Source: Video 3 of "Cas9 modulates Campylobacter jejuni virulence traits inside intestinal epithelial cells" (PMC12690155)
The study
The authors compare C. jejuni strains that make the CRISPR-associated protein Cas9 with cas9 gene deletion mutants, testing cell envelope permeability, antibiotic susceptibility, motility, and behaviour in human intestinal epithelial (Caco-2) cells.

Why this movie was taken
It is one of four recordings of bacteria in liquid, covering wild type and cas9 deletion mutant of two strains, GB11 and NCTC11168. From the file order this one is most likely wild-type NCTC11168 (which carries cas9); the file has no strain label, so the mutant of the same strain cannot be fully excluded. Bacteria were diluted to OD600 0.2-0.4 in cell culture medium pre-heated to 37 °C and filmed immediately on an Olympus phase-contrast fluorescence microscope with a colour camera at x40. No fluorescent marker is described for these recordings. Single panel; no scale bar, clock or frame interval is given.

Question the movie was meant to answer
How do bacteria of this strain move in liquid medium, for comparison with the matching strain that differs in cas9?

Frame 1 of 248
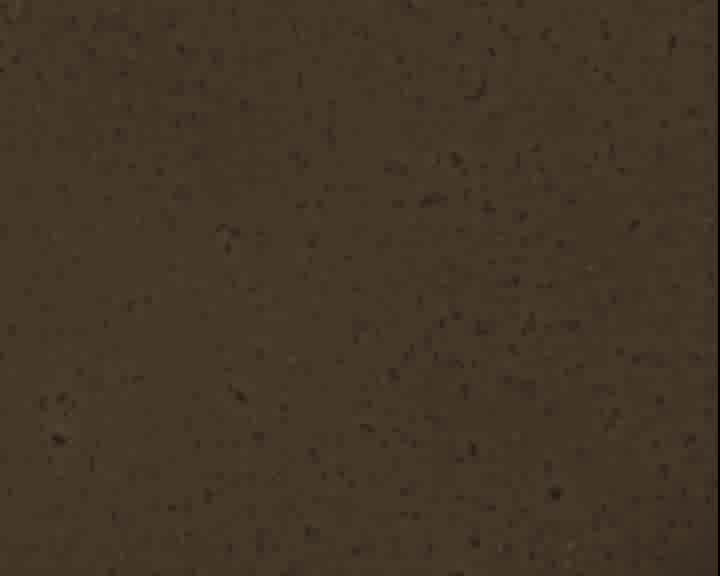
These are live *Campylobacter jejuni* cells suspended in warm culture medium, each a slender helical rod that normally carries a flagellum at both poles. In other work, motors in the envelope use the ion gradient across the inner membrane to spin these filaments. In viscous fluid the leading flagellum usually wraps around the cell body and thrusts together with the trailing one, while in plain broth about half of the swimmers kept both filaments extended; reversals swap which filament is wrapped (PMC7332011). Chemotaxis signalling tunes such reversals and so redirects the swimmer. Cas9 is an RNA-guided DNA-cutting enzyme and not part of this machinery, so any effect on swimming would probably be indirect, through gene expression or the state of the envelope. The recording, probably of the cas9-carrying NCTC11168 strain, provides one side of that comparison.

At the start the population is dispersed: many small, dark cells, their contrast coming from their dense cytoplasm, lie mostly apart, with a few close groups that could be loose clumps, dividing pairs or chance overlaps. Short elongated profiles at many angles suggest no common alignment. Fainter ones may be cells out of focus, or cells this coarsely compressed first frame renders poorly. Helical shape and flagella are not resolved, and one frame cannot separate swimmers from drifting or non-motile cells; that needs individual paths that differ from their neighbours'.

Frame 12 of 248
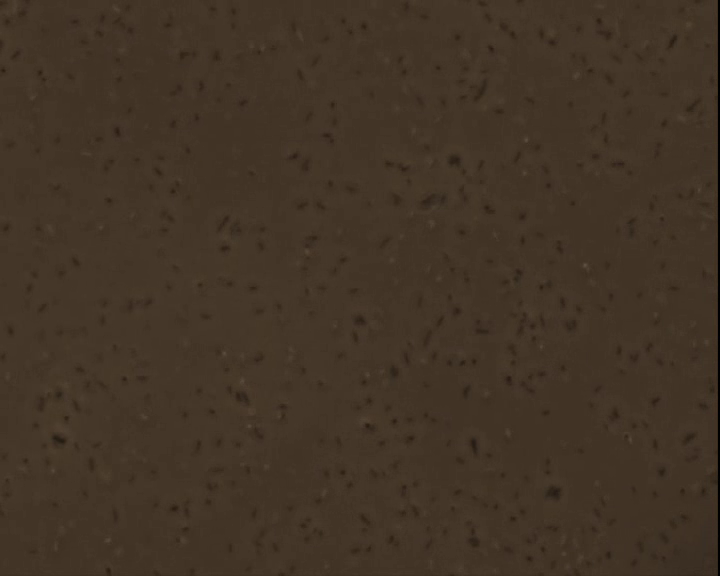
Most of the *Campylobacter* cells hold their positions, but a handful are already swimming. Beside the V-shaped pair to the right of the loose ring, one cell runs about five body lengths along a nearly straight path in the last six frames. Another below and left of the ring climbs more than two body lengths, and a third, below and left of the large rod, follows a straight line. They head in different directions while their neighbours stay put, so flow cannot be carrying them; flagellar propulsion is the only likely cause of paths this straight and fast.

The majority, several hundred cells, keep nearly the same spacing and only jitter and turn. Brownian buffeting could explain that, and these cells may be resting on the glass, have idle motors or lack working flagella. The large rod in the lower middle stands almost upright and barely turns. The apparent rise in cell number is video compression clearing, not growth or arrival.

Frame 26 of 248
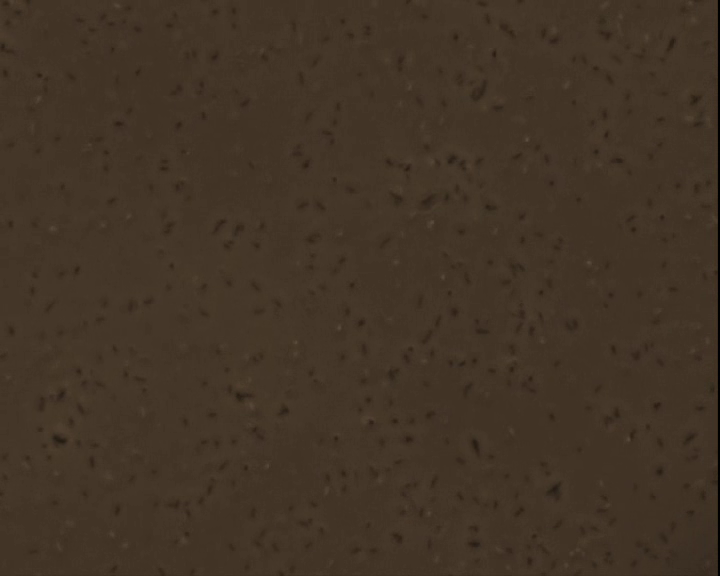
A few *Campylobacter* cells swim while the rest jostle, and one of them reverses. The cell to the left of the slanted chain backs away along the line it had just followed, stops after a few body lengths and runs up the same line again. Back-and-forth runs like this are known from *C. jejuni* as darting motility (PMC7332011), and Brownian steps would not retrace a line so directly. To the lower left of the large rod, another cell sweeps along a smooth curve of some eight body lengths, and below the L-shaped pair a third crosses toward the chain. All move in different directions, so the medium is not carrying them.

Most others stay put and turn independently. A compact dark body in the upper middle opens into separate profiles by the end, most likely overlapping or weakly attached cells moving apart; division is too slow, since *C. jejuni* typically takes an hour or more to double. The dark clump at lower right goes from rounded to angular, as if its members pivot while held together. The large rod barely turns.

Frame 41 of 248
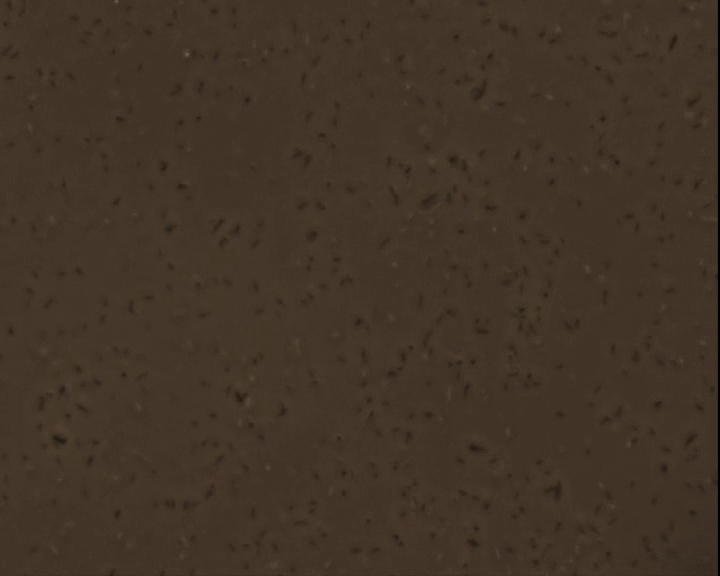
The large *Campylobacter* rod in the lower middle turns in place, pivoting about 60 degrees from steep to nearly flat while its centre barely moves. It is free enough to rotate but makes no net headway, as expected for a cell lying loosely on the glass or held at one point. The turn keeps one direction, which could reflect weak flagellar torque, though Brownian rotation can also look steady over so short a stretch. The rod could also be two joined cells, since its bulk exceeds that of most neighbours.

Other cells are plainly motile. The darting cell to the left of the slanted chain runs down its line again and starts back up, its second return trip. Below the L-shaped pair, the cell that had been crossing toward the chain goes on for a few body lengths and stalls. Another passes between the chain and the ring. At the upper end of the chain a compact cell becomes elongated, probably by tilting into the focal plane. Most others only jostle near their earlier places.

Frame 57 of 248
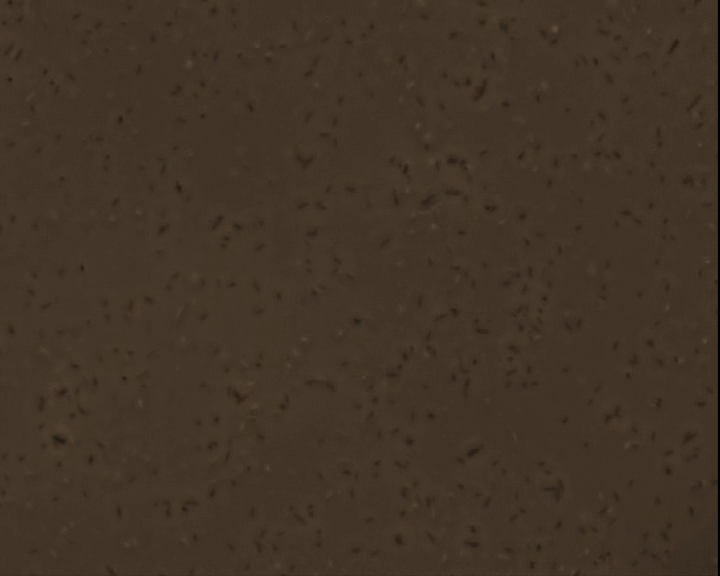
The large *Campylobacter* rod in the lower middle keeps pivoting about a nearly fixed centre: it starts slightly tilted, passes through flat and ends inclined the other way, turning roughly an eighth of a revolution, most of it in the second half. A steadily driven tethered cell would be expected to complete repeated turns, so this uneven, partial swing fits thermal rotation of a loosely held cell at least as well as flagellar torque.

Well to its left, the darting cell changes its habit: a compact profile becomes long and slender and leaves along a bend instead of retracing its line. Growth could not lengthen it so quickly; the body is probably turning flat into the focal plane as it swims, with motion blur adding to its length. Above the V-shaped pair another cell makes a short run, and two cells far to the left of the large rod move steadily apart from their neighbours. The curved chain opens into separate profiles, supporting loose contact. Most other cells still jostle in place.

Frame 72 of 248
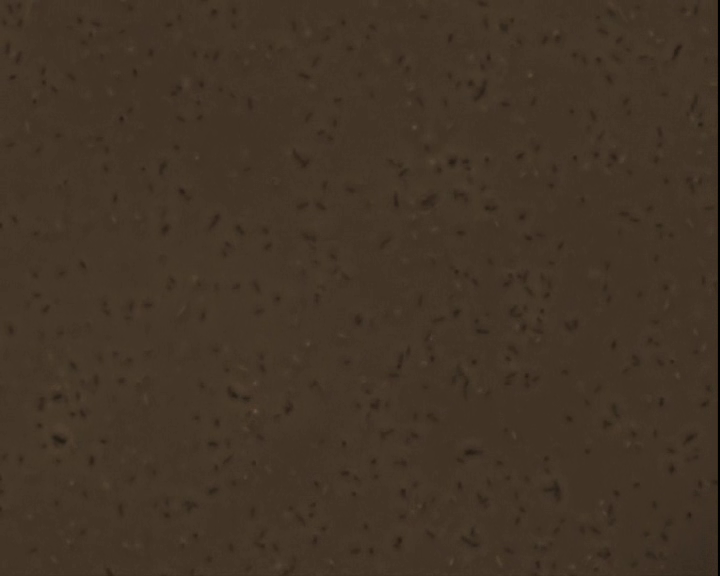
One *Campylobacter* swimmer traces a wide, smooth arc: the slender curved cell well to the left of the large rod loops round more than half a circle, about five body lengths across, and ends on the opposite side. The slender profile is lost from its old place because the cell swims away. Constant curvature in one sense points to steady flagellar drive; in other flagellated bacteria such as *E. coli*, drag against a nearby surface bends paths into circles (PMC4438609), so this cell is probably swimming along the glass. A second cell, farther to the lower left, runs nearly straight for several body lengths.

The large rod reverses its swing: inclined at the start, it holds that angle for most of the interval, then returns to nearly flat, its centre barely moving. Back-and-forth turning favours Brownian rotation of a loosely held cell, although motor reversals could also change its direction. In the upper middle, an arched row opens into separate groups that were probably overlapping or weakly attached. Most cells keep their places and jostle independently.

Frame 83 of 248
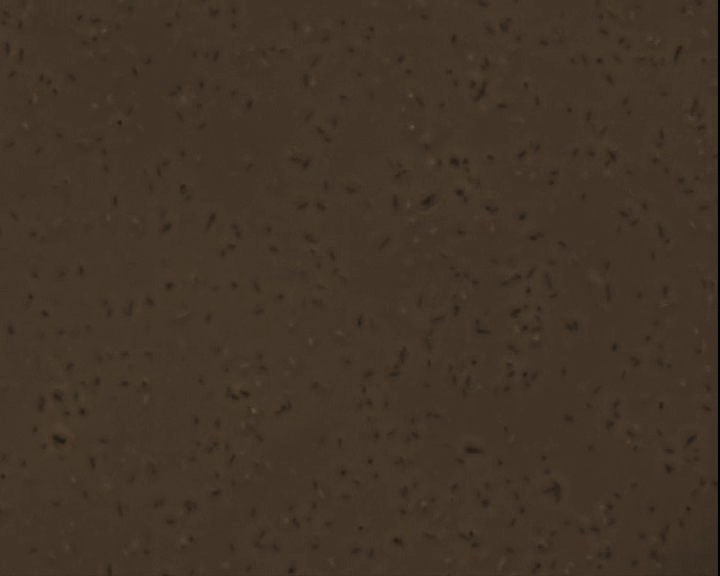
The *Campylobacter* cell that looped to the left of the large rod now doubles back along the end of its arc and curves away, so it reverses as well as runs. Far to the lower left a much faster cell crosses more than ten body lengths in almost a straight line, and near it another runs steadily sideways. Speeds therefore differ widely among the few swimmers. Motor output, distance from the glass and body shape could all contribute; the movie does not separate them.

The great majority remain in place. Right of the slanted chain, a dark, forked body resolves early into separate short rods that stay close together, and a compact group below the chain spreads into fainter profiles; overlapping cells moving apart by small steps would explain both. The large rod carries its return swing slightly past flat about the same centre, which adds no evidence of sustained rotation. In the upper middle, an arched profile condenses into compact bodies, probably by tilting or shifting overlap.

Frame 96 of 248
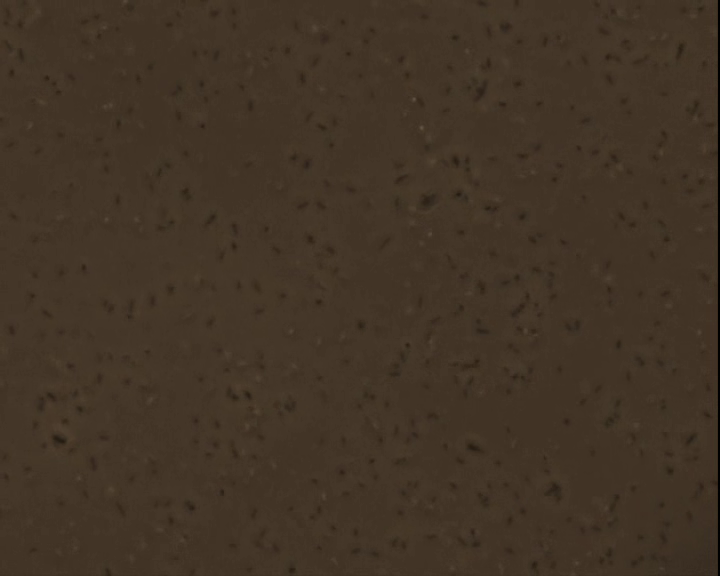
A *Campylobacter* swimmer, probably the cell that had been looping, runs past the lower end of the slanted chain and on to the cells on its far side, covering some eight body lengths along a gentle curve. At the far right another goes almost straight for a similar distance, and a third arcs through the cells far to the lower left. Their stationary neighbours do not move with them, so each swimmer is driving itself.

Below and to the right of the chain, the large rod tilts further past flat, wavering on the way before it settles at an incline, its centre in place. A motor driving a tethered cell should keep turning it, so this hesitant swing fits thermal rotation best, perhaps with weak flagellar torque. In the loose ring right of centre, short profiles come together into a slanted row, and the upper rod of the chain gives way to compact bodies, probably through tilting or overlap. The L-shaped pair beside the ring keeps its form throughout, so its members may be stuck to each other or to the glass.

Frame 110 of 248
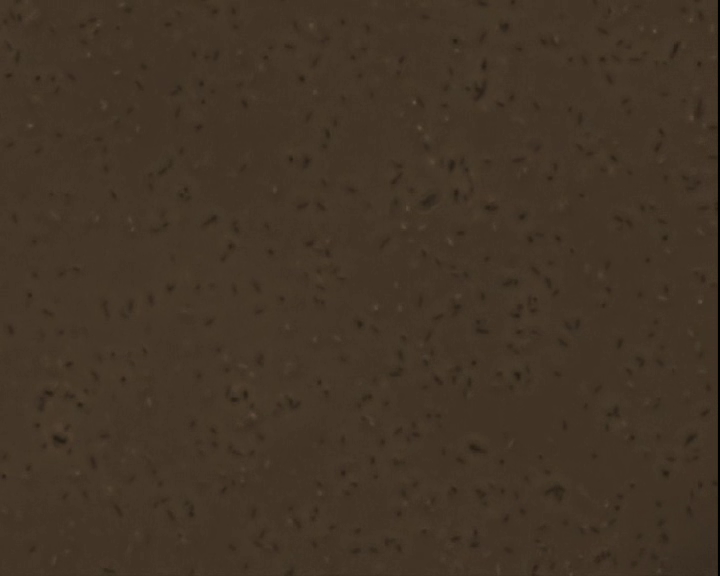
The *Campylobacter* swimmer that had passed the slanted chain keeps going: it crosses below the L-shaped pair, skirts the lower edge of the loose ring and reaches the gap before the V-shaped pair, where it slows. Over this and the preceding run its heading hardly changes, as sustained flagellar thrust would produce. Above the L-shaped pair another cell makes a short run, and far to the lower left a cell follows a curved path.

Most cells only rearrange locally. In the ring, the slanted row formed earlier opens around mid-interval into short, separate bodies, as a chance alignment of jostled cells would. The L-shaped pair keeps its form and place, strengthening the case that it is stuck. The large rod in the lower middle stays near the incline it had reached, which gives no support for a continuously turning motor. In the upper middle, a slender curved profile emerges late, probably neighbours lining up or a curved cell tilting into focus; growth would be far too slow.

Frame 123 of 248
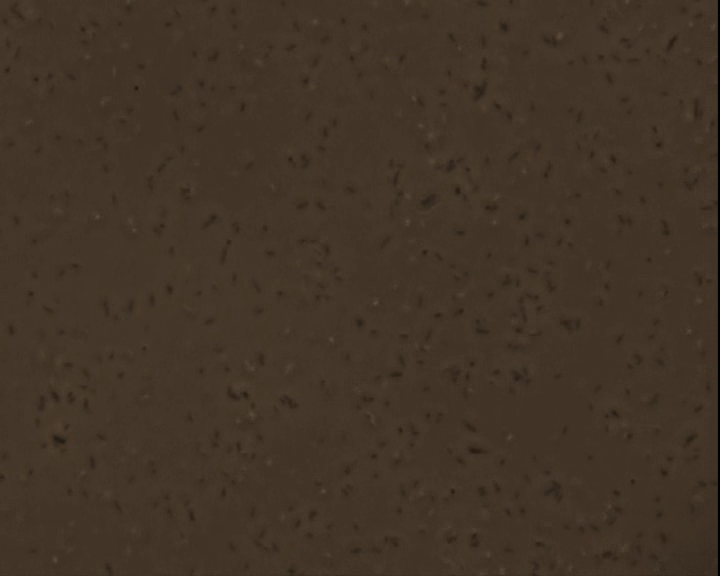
Two *Campylobacter* cells now show propulsion clearly. From the slanted chain a dark rod sets out and glides about four of its body lengths toward the large rod, its long axis lying along its path. Between the ring and the V-shaped pair, the swimmer that had slowed there turns back to the ring's lower edge, then reverses again and runs up to the pair. Short runs broken by reversals match the darting known for *C. jejuni*. By the end this cell lies against the pair, so the V looks filled in and compact although its two members have not moved.

The L-shaped pair keeps its form. In the ring, short bodies line up into an upright, branched row, probably another chance alignment. The large rod stays inclined for most of the interval, then turns back toward flat about the same centre; a second reversal favours thermal rocking, although weak, reversing flagellar torque would look similar. The slender curved profile in the upper middle has broken up. Most cells still jostle without travelling.

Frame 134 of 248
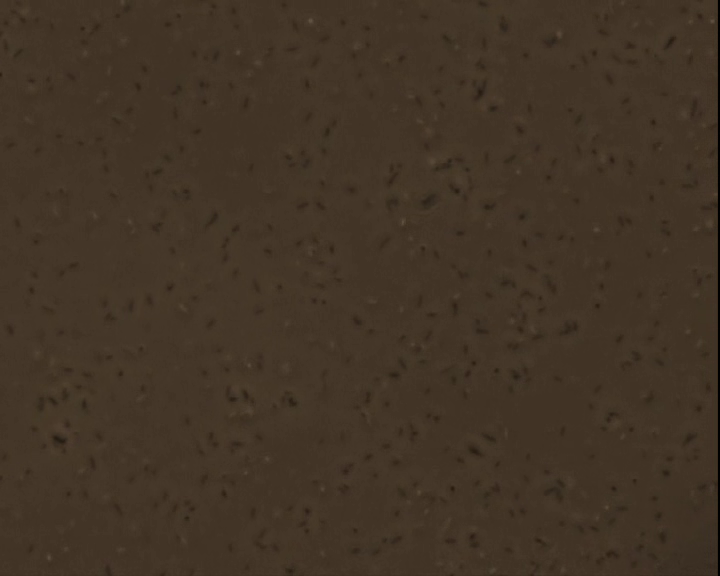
A *Campylobacter* swimmer shuttles across the V-shaped pair beside the ring. It overlies the pair at the start, emerges as a slanted rod on the far side, comes back over the pair, appears on the ring side and lies across it once more at the end. The pair's own members keep their places, so its apparent stretching and closing come from the visitor. At least two reversals in about ten frames suggest a motor that switches often, or a swimmer repeatedly drawn back along the glass.

The dark rod from the slanted chain continues more slowly, gliding about two body lengths to pass just above the large rod, where it stops and slips back slightly. The large rod leaves its nearly flat position early, tilts again and holds that incline with its centre almost fixed, which fits thermal rocking. The upright, branched row in the ring breaks into separate bodies that stay close, supporting chance alignment. The L-shaped pair largely keeps its form, and most cells only jostle.

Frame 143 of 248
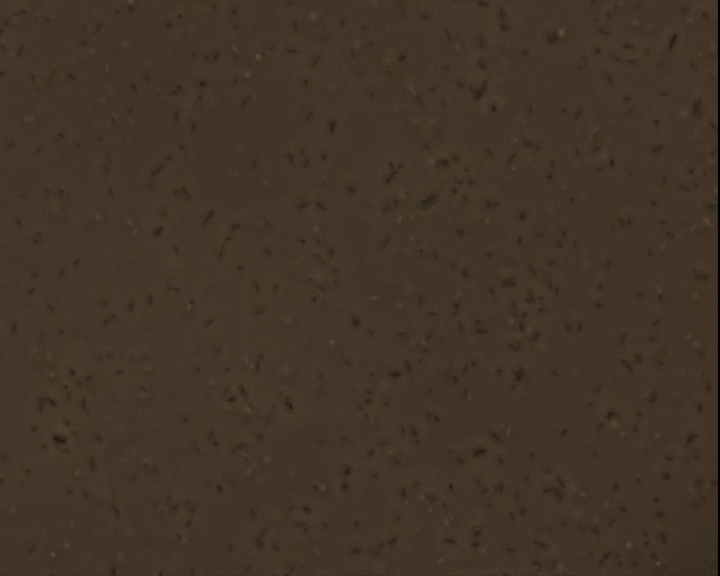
The shuttling *Campylobacter* cell leaves the V-shaped pair: it slides off the side away from the ring and runs in a broad curve for about eight body lengths, leaving the pair as two short, upright bodies in their original places. A cell that can move off at full pace was not adhering firmly to the pair or to the glass beneath it.

The dark rod above the large rod first slips back by about a body length and then regains its place, staying close while it changes angle. It may be pausing, or held briefly near its neighbour. The large rod itself abandons its incline, turns back to nearly flat early, lingers there and ends tilted slightly the other way, its centre barely moving. This reversal with a pause is what thermal rocking of a loosely held cell would give; weak torque that stops or reverses is not excluded. Far to the lower left another cell runs straight for several body lengths. The L-shaped pair persists, and most cells rock in place.

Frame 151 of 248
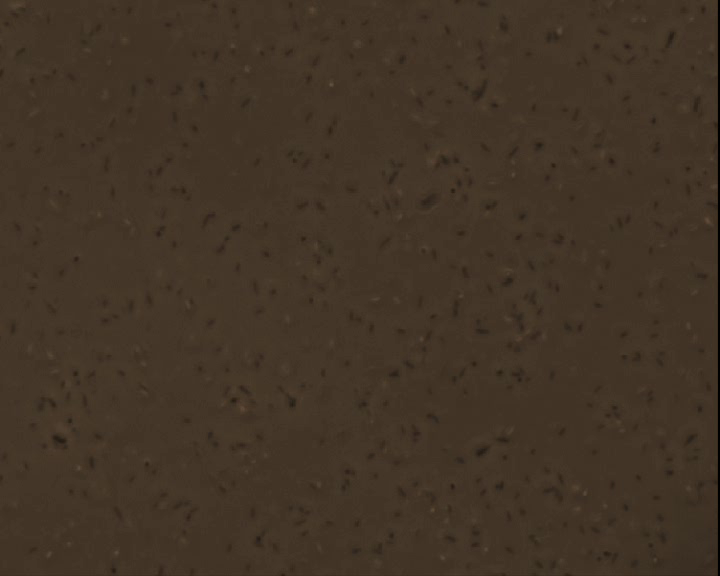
The large *Campylobacter* rod in the lower middle again shows no sustained rotation in one direction: from a slight tilt it levels a little by mid-interval, then swings back to a steeper incline, its centre almost fixed. The smaller rod just above it, the one that glided in from the slanted chain, creeps on past by less than a body length while it slants and flattens out of step with its larger neighbour. Independent swings at such close range argue against a shared local current.

Elsewhere swimming continues. On the far side of the V-shaped pair from the ring, the cell that had left the pair, or one following the same route, keeps heading away for several body lengths. Far to the left of the large rod another makes a steady diagonal run. To the right of the ring, slanted rods shorten early into compact bodies, probably as they tip toward the viewing axis, and the dark cluster below them loosens. The L-shaped and V-shaped pairs keep their places, as do most cells.

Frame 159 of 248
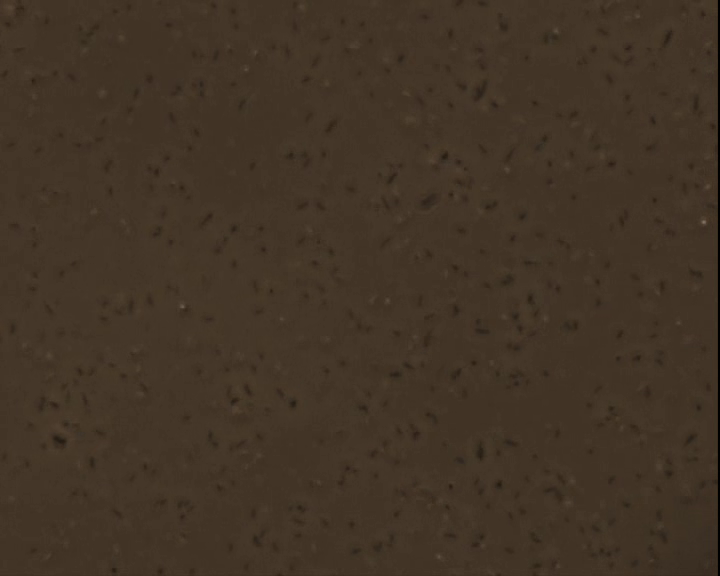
The large *Campylobacter* rod in the lower middle makes one of its widest swings so far, steepening from an incline to upright by the end with its centre almost fixed. From its recent level position this is about a quarter turn in one direction, so weak flagellar torque deserves some weight. It is still not a full revolution, and after so many reversals and stalls thermal rotation of a loosely held cell remains sufficient. The smaller rod beside it edges further past, by about one body length.

Swimmers remain few but distinct. Above the V-shaped pair a cell runs outward for several body lengths in a straight line. Farther out, a cell where the earlier shuttling swimmer had been heading doubles back, consistent with another reversal. In the ring, short bodies line up into an upright row by mid-interval and come apart again, another brief alignment rather than lasting adhesion. The L-shaped pair persists and the V-shaped pair changes little, while most cells only jostle.

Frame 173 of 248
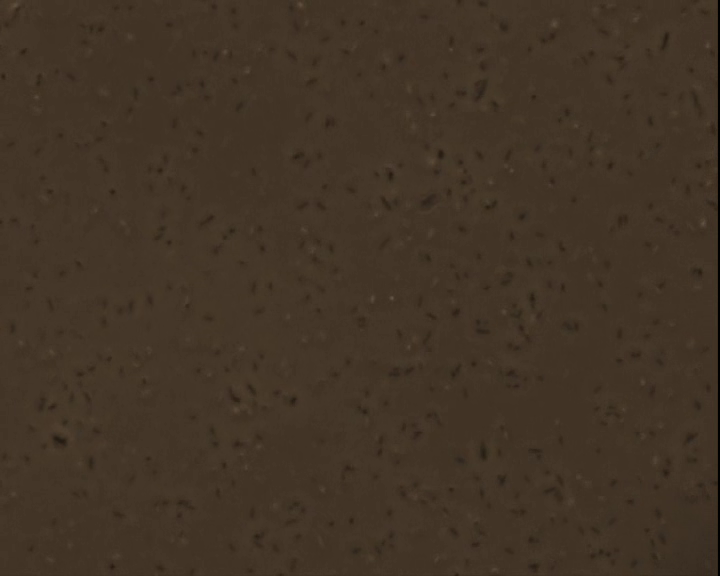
The large *Campylobacter* rod in the lower middle stops turning: it holds the upright angle it had just reached for the whole interval, with its centre nearly fixed. A working motor on a tethered cell would be expected to carry it on through a full turn, so this stall lowers the weight of flagellar torque. Thermal rocking with temporary sticking to the glass is probably enough, although an idle or paused motor would look the same.

Just to its right, the smaller rod that came from the slanted chain moves on by nearly two body lengths, tilting as it goes and ending almost flat. It can be followed without a break and keeps the same general heading, so it is creeping onward rather than wandering at random; its slowness suggests weak or intermittent thrust against drag from the glass. In the upper middle another cell advances several body lengths, and one far to the right makes a short run. The L-shaped pair persists, and most other cells jostle locally.

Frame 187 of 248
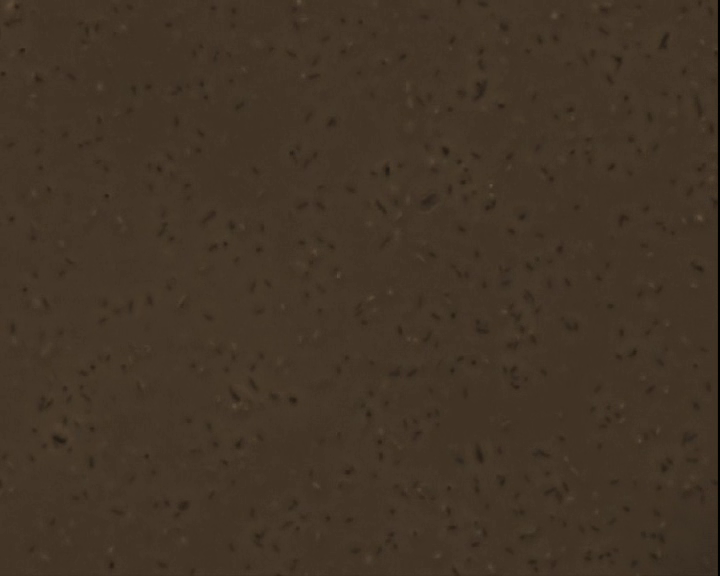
The large *Campylobacter* rod in the lower middle turns only a little: it stays upright at first, then leans slightly around mid-interval and keeps that tilt, its centre nearly fixed. It is therefore not permanently stuck, but so small a movement fits thermal rocking with intermittent sticking better than a steadily turning motor.

The smaller rod to its right all but pauses, shifting by less than a body length while it slants and flattens. Having glided in steadily from the slanted chain, it now looks like a swimmer whose motor has idled or whose body is caught on the glass; the movie cannot tell these apart. This is one of the quieter intervals for swimming, and I can follow only a short run or two, including one at the far right. Below the ring, a group spreads into a small curved cluster, probably through tilting and shifting overlap. The L-shaped pair persists and neighbours share no drift.

